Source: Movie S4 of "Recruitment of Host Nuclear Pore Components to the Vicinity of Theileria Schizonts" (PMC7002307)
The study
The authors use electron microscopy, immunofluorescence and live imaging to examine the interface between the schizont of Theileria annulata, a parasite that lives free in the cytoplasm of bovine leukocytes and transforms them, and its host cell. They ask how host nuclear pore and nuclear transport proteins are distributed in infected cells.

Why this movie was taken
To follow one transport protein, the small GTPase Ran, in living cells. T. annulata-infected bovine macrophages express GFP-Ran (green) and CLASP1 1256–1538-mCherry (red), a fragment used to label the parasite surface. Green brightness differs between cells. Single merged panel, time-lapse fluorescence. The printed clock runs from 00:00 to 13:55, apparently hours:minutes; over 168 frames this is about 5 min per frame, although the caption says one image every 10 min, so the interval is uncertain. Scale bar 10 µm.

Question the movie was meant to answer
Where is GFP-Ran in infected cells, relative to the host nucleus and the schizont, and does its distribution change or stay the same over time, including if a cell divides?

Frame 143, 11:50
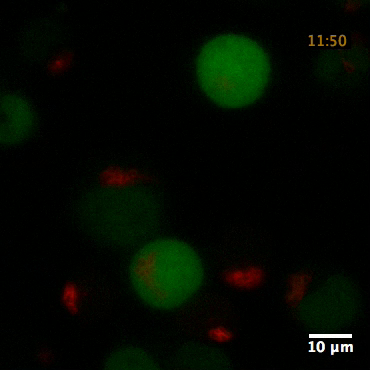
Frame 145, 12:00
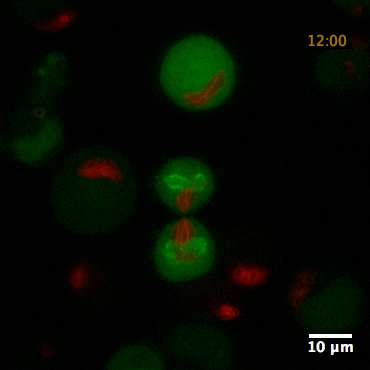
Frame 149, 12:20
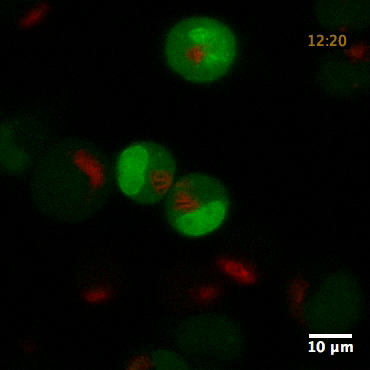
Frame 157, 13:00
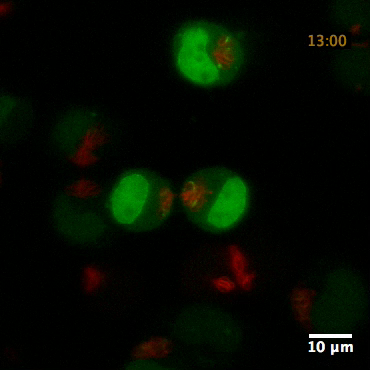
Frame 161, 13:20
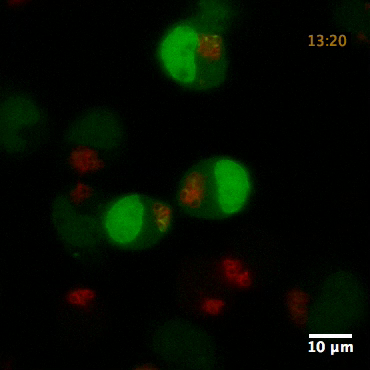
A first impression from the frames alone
Ran returns to the parasite well after nuclear import resumes, following a stage of cytoplasmic specks. Seen: by 12:20 Ran packs smooth daughter nuclei while the schizonts stay dark. Small Ran specks appear in the cytoplasm from about 12:15-12:25, strands lie on the schizonts by 12:40-12:45, and few specks remain elsewhere at 13:00. The delay shows that nuclear import and the Ran gradient are not enough to refill the parasite pool. Inference: binding structures must first assemble or be delivered, and the specks may be the precursors that collect at the parasite.

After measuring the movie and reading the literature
Ran forms specks before returning to the parasite
In three dividing infected cells in one movie, the transport protein Ran refilled the new nuclei first, then showed as small cytoplasmic specks, and only later coated the parasite again, the same order the authors describe for its partner protein RanGAP1.

The main test is missing: nothing in this movie follows a speck to the parasite or shows a nucleoporin in it. What can be seen is an order of events. When a Theileria-infected macrophage divides, the Ran that coats the schizont in interphase is lost and must be restored. In 3 of 3 dividing cells (two bright cells measured, one dim cell by eye) Ran refills the daughter nuclei first, appears as cytoplasmic specks next, and coats the parasite last. In the left cell the schizont is still darker than the cytoplasm around it when nuclear Ran is near its final level. Specks far from the parasite fall from 1.5-2.5 per frame at f148-151 to 0-0.08 after 13:00 in both its daughters while specks on the parasite rise. Dark-peak controls gave none at this threshold and metaphase cells gave none. The half-rise of parasite Ran trails nuclear Ran by about 11-12 frames in the two measured cells, near one hour by the clock, twice that by the caption.

Two results go against the first reader. In the right cell distant specks do not decline by 13:00 (1.0 v 1.0 per frame), and the dim cell still has them while its parasite fills. Fixed interphase cells in Fig S3 also hold puncta in the cytoplasm with a coated parasite. So the claim that specks collect at the parasite is compatible with one cell's daughters and unproven.

That a filled nucleus is not enough to load the parasite is supported. It is also seen at mitotic entry, where parasite Ran is lost one frame before nuclear Ran disperses in 2 of 2 bright cells. The Ran gradient as such was not measured, and the missing binding site is untested.

The source paper gives most of this already. It reports nucleoporins and RanGAP1 going to the envelope, then to cytoplasmic puncta, then to the parasite once the envelope is complete (Fig 2, S4, S5). Movie S3 shows the first two steps but stops before clear parasite loading; Fig S1 shows no porous membranes soon after release from a mitotic block. For Ran the paper states only a cell cycle-dependent association, and Fig 6C is interphase. What is left as new is Ran's own specks and delay.

The likeliest account is that Ran binds annulate lamellae reforming after mitosis, which carry RanGAP1 and RanBP2 in other cells and fuse with the nuclear envelope in HeLa cells. Whether the schizont captures such foci would need fast 3D imaging of Ran with a tagged nucleoporin.

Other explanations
1) Specks dissolve or insert in the nuclear envelope while parasite sheets form independently (about 40%). For: in HeLa cells small annulate lamellae fuse with the envelope in G1 (PMC13180977); right and dim cells keep specks while the parasite fills. Against: near rise with far fall in A and B, a correlation only.
2) One plane hides earlier parasite strands (about 10%). For: single plane, rotating cells; R has near specks at f149-151. Against: the schizont is in plane and dark in all three cells after nuclear refilling.
3) Noise or GFP overexpression aggregates (about 5%). Against: dark-peak controls, none in metaphase f139-144, and endogenous RanGAP1 and MAb414 puncta at the same stage.
4) Endosomes or autofluorescence (about 5-10%). The dim cell's specks are the most exposed to this; no colour control excludes it.
5) Red bleed into green: rejected, schizont bright red and dark in green at f147-150.
Figures for 1 and for the speck-joining account are exclusive; 2-5 concern whether the sequence is real.

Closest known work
Nearest, opened: PMC7002307 (source). Same sequence envelope, puncta, parasite for RanGAP1 and nucleoporins; left as new are only the Ran specks and the measured Ran delay.
PMC8096294 (opened, same group's review): annulate lamellae disperse at mitosis and realign at the schizont after cytokinesis; lists Ran; no speck stage for Ran.
PMC13180977 (opened): small dynamic annulate lamellae foci in G1 HeLa cells that fuse with the envelope; Nup label, no parasite.
PMC8716781 (opened): nucleoporin granules restricted to early G1 when FXR1 is lost; no parasite.
PMC4671610 (opened): RanGAP1/RanBP2 and transport complexes at annulate lamellae; both pore types reassemble at the end of mitosis.
PMC2755469 (opened): live GFP-Ran through mitosis; Q69L mutant can be punctate in cytoplasm; no wild-type post-mitotic specks in the passages read.
PMC6615687 (Ren 2019): could not be opened; known only from a citation.

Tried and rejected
First speck detector (6 sd, merged cells) too strict and truncated; replaced in checks. A check values for the left cell at f135-137 disagree with the images (strands are present) and are segmentation errors, not used. The claim that far specks have gone by 13:00 failed in the right cell (p=0.39) and in the dim cell by eye. A later cut at f160 (p=0.03) was chosen after seeing the data. The left-daughter permutation p below 1/20,000 pools correlated frames and is not evidence across cells. Speck linking: not possible at 5-min single-plane sampling. Bleed-through and repeated frames rejected.

